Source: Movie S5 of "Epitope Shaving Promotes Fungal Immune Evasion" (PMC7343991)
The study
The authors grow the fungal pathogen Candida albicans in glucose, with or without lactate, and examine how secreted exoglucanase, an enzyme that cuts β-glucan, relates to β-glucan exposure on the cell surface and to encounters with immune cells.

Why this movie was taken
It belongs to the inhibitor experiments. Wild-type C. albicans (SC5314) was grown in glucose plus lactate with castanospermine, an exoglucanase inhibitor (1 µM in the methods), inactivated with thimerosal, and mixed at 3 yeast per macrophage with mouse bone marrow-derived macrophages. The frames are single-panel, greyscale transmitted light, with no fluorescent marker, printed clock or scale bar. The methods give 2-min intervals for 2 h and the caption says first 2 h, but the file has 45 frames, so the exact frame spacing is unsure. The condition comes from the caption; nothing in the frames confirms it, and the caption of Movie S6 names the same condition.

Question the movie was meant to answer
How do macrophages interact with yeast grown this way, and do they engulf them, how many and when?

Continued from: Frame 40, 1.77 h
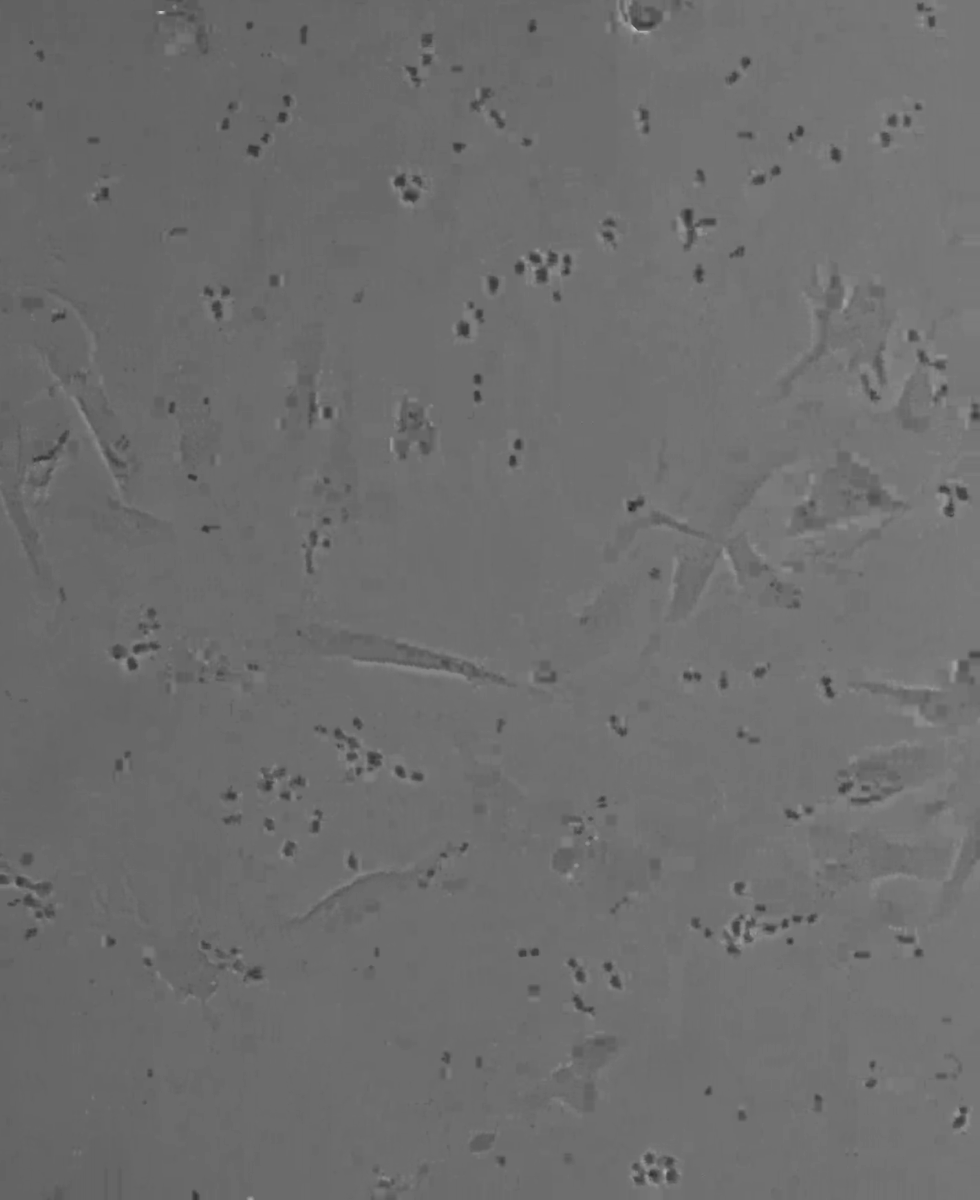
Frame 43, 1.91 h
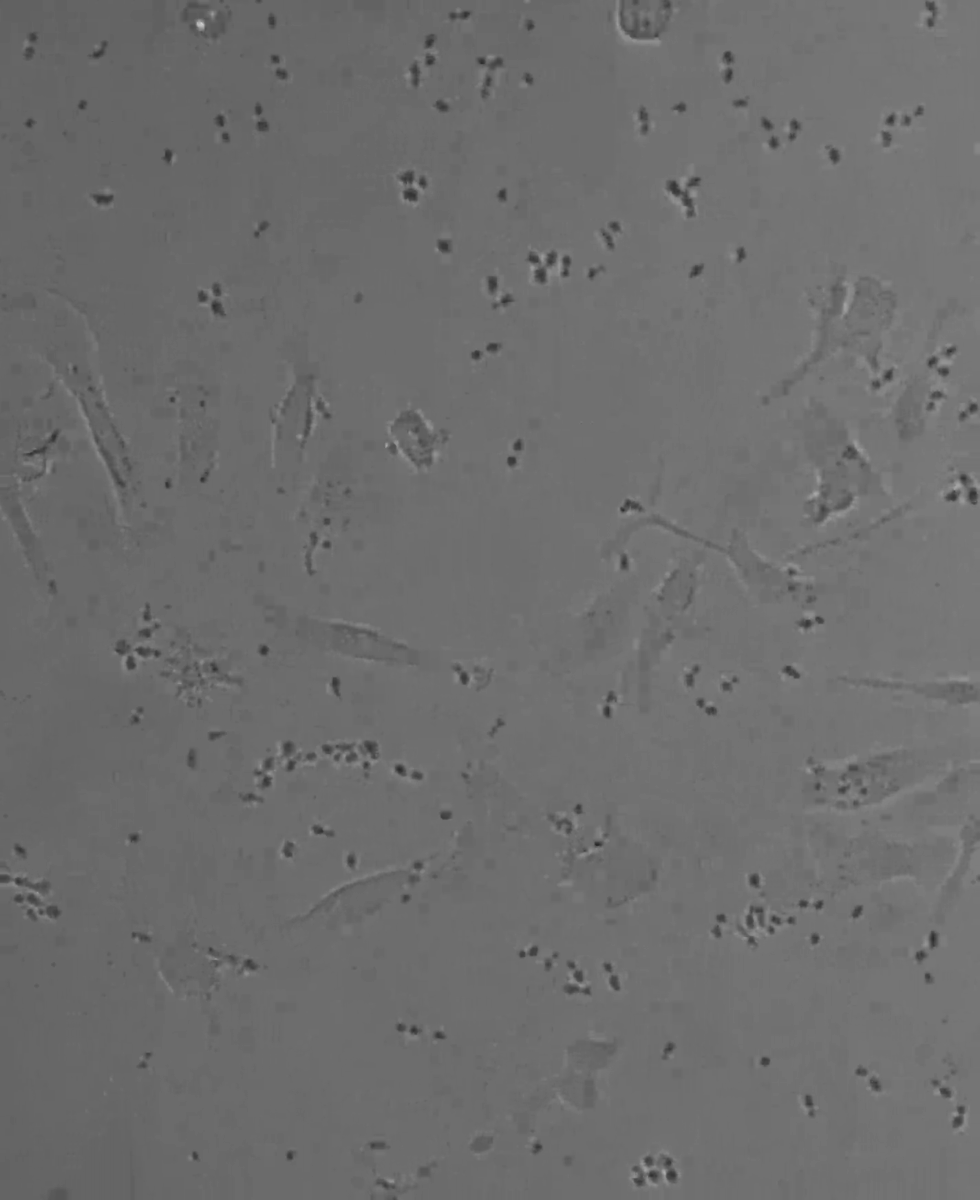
The smooth oval macrophage on the right is probably still feeding while it redistributes earlier cargo. Its blunt front advances step by step onto the yeast pair just ahead, which meets the leading tip and is then no longer distinct outside. Meanwhile the packed dark bodies spread out behind the front, as expected of separate phagosomes moving inward, although the latest yeast could still lie on its surface.

The star-shaped macrophage and the tapered cell beneath it now separate clearly as two overlapping cells: the lower one draws off the junction, gathers into an oval, then extends a tail in another direction, while the upper one keeps its long arm with yeast still at the end and dark bodies in its foot.

The granular macrophage narrows and gathers dark bodies toward one end, favouring a working cytoskeleton. The long tapered macrophage that swallowed the yeast pair earlier shortens its tail and leaves a yeast and a scrap of membrane beyond it, so that contact did not secure them. Free yeast elsewhere collect into a chain with no visible macrophage, probably by drift. Many remain uneaten.

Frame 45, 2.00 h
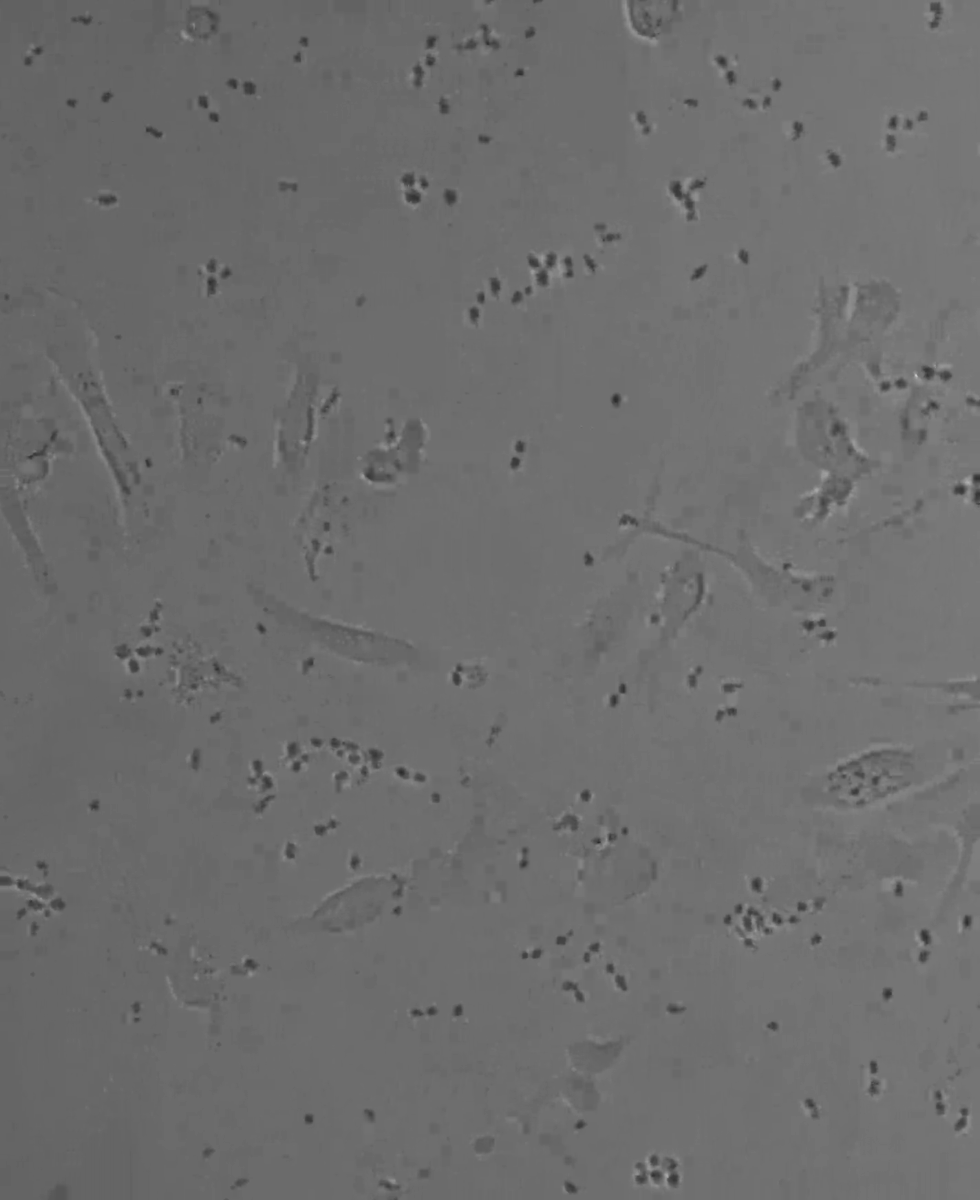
The smooth oval macrophage on the right now looks heavily loaded. Its body draws into a sharper oval packed with many dark bodies, while a thin, mostly clear front extends ahead of them. The bodies at its leading edge move back from the margin first and stay inside as the cell compacts, supporting uptake of the last yeast pair and inward phagosome transport. Transmitted light still cannot prove closure or give a reliable count.

The granular macrophage pinches into a neck between its rounded body and the end bearing dark bodies, so that cargo may be held at a trailing end rather than carried deep inside. The compact fringed cell first narrows, then opens into lobes around small round bodies, possibly a new capture. At the lower left the yeast chain splits: its far end stays outside while the part against the cell blurs into the margin, so loosening and uptake cannot be told apart.

Free yeast extend their chain by drift. By the end, at least six macrophages probably hold yeast, including the spindle cell with its row from the first minutes, but many yeast remain uneaten; without a comparison condition, castanospermine's effect cannot be judged.

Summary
Macrophages must meet yeast, hold them, and then enclose them by actin-driven membrane extension. Here the killed yeast arrived largely by settling and drift, so more came to lie among the macrophages as the movie went on. Uptake began early in a few cells while most crawled, extended and retracted. The spindle cell had a row of about six yeast-sized bodies at its base by 0.09 h and probably closed over another yeast between 0.18 and 0.23 h; it kept the row to 2.00 h. The elongated cell near the left border probably took in yeast on both flanks by 0.50 h. Probable uptake followed in the upper-border cell (by 0.77 h) and a small oval cell (by 1.14 h). The tapered cell towed a yeast pair at its tip (0.50 h), carried it back along its margin (0.95 h) and enclosed it between 1.14 and 1.23 h. The most heavily loaded was the smooth oval macrophage on the right: a clump at its tip disappeared between 1.27 and 1.32 h, yeast-sized bodies then sat inside its margin (1.45 h), it probably took further yeast by 1.64 and 1.91 h, and it was packed with dark bodies at 2.00 h. Other contacts broke or stayed unproductive, and many yeast remained free.

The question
The movie answers this partly. Macrophages contact, tether and probably engulf yeast grown this way, from the first minutes onward. At least six of the macrophages in view probably hold yeast by the end, unevenly loaded. The right-hand oval macrophage, before and after clump loss (1.27 and 1.45 h), and the tapered cell (1.14 to 1.23 h) give the best evidence. Passage from outside to inside takes about one to three recorded steps. That is in line with the 4.2 min average measured elsewhere for UV-killed C. albicans once bound, against 6.7 min for live wild type [PMC3305454], but exact times depend on the uncertain frame spacing. I cannot give a reliable number engulfed: unlabelled transmitted light does not separate internal from overlying yeast or native vacuoles, and cells cross the field edge. The paper's movie of glucose-grown yeast also shows a macrophage packed with dark bodies, and its glucose-plus-lactate movie differs in yeast supply and focus, so these single fields do not show an effect of castanospermine, exoglucanase or β-glucan exposure. A later study found that the endoglucanase Eng1 contributes more than the exoglucanase Xog1 to lactate-induced masking [PMC11208952], so blocking exoglucanase alone need not fully restore exposure.

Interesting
1. Loading is uneven: several macrophages take yeast, but the right-hand one swallows a whole clump. This could reflect differing receptor levels or activation, or simply local prey supply. Moderate confidence. Track many cells with labelled yeast and an outside-only stain, score uptake per contact, then stain for Dectin-1.

2. Some contacts last without ingestion, as at the elbow of the star-shaped macrophage, while the tapered cell carried its yeast along the margin for many steps before enclosing it. Binding may be too weak, too sparse or in the wrong place to trigger closure. High confidence that contacts differ in outcome, low for the cause. Image F-actin and Syk activation at contacts, comparing β-glucan-blocked yeast and Dectin-1-deficient macrophages.

3. The fringed macrophage turned granular, rounded to a sphere by 1.36 h, then spread again and was changing shape at 2.00 h. Reversible detachment, recovery from injury or an interrupted division could explain it. High confidence in the sequence, low in the cause. Fading of flat cells should not be read the same way: detail falls and returns together in all four movies compared, with or without inhibitor, so it mostly belongs to the recording. Add viability and DNA dyes, and image yeast-free wells with and without illumination.

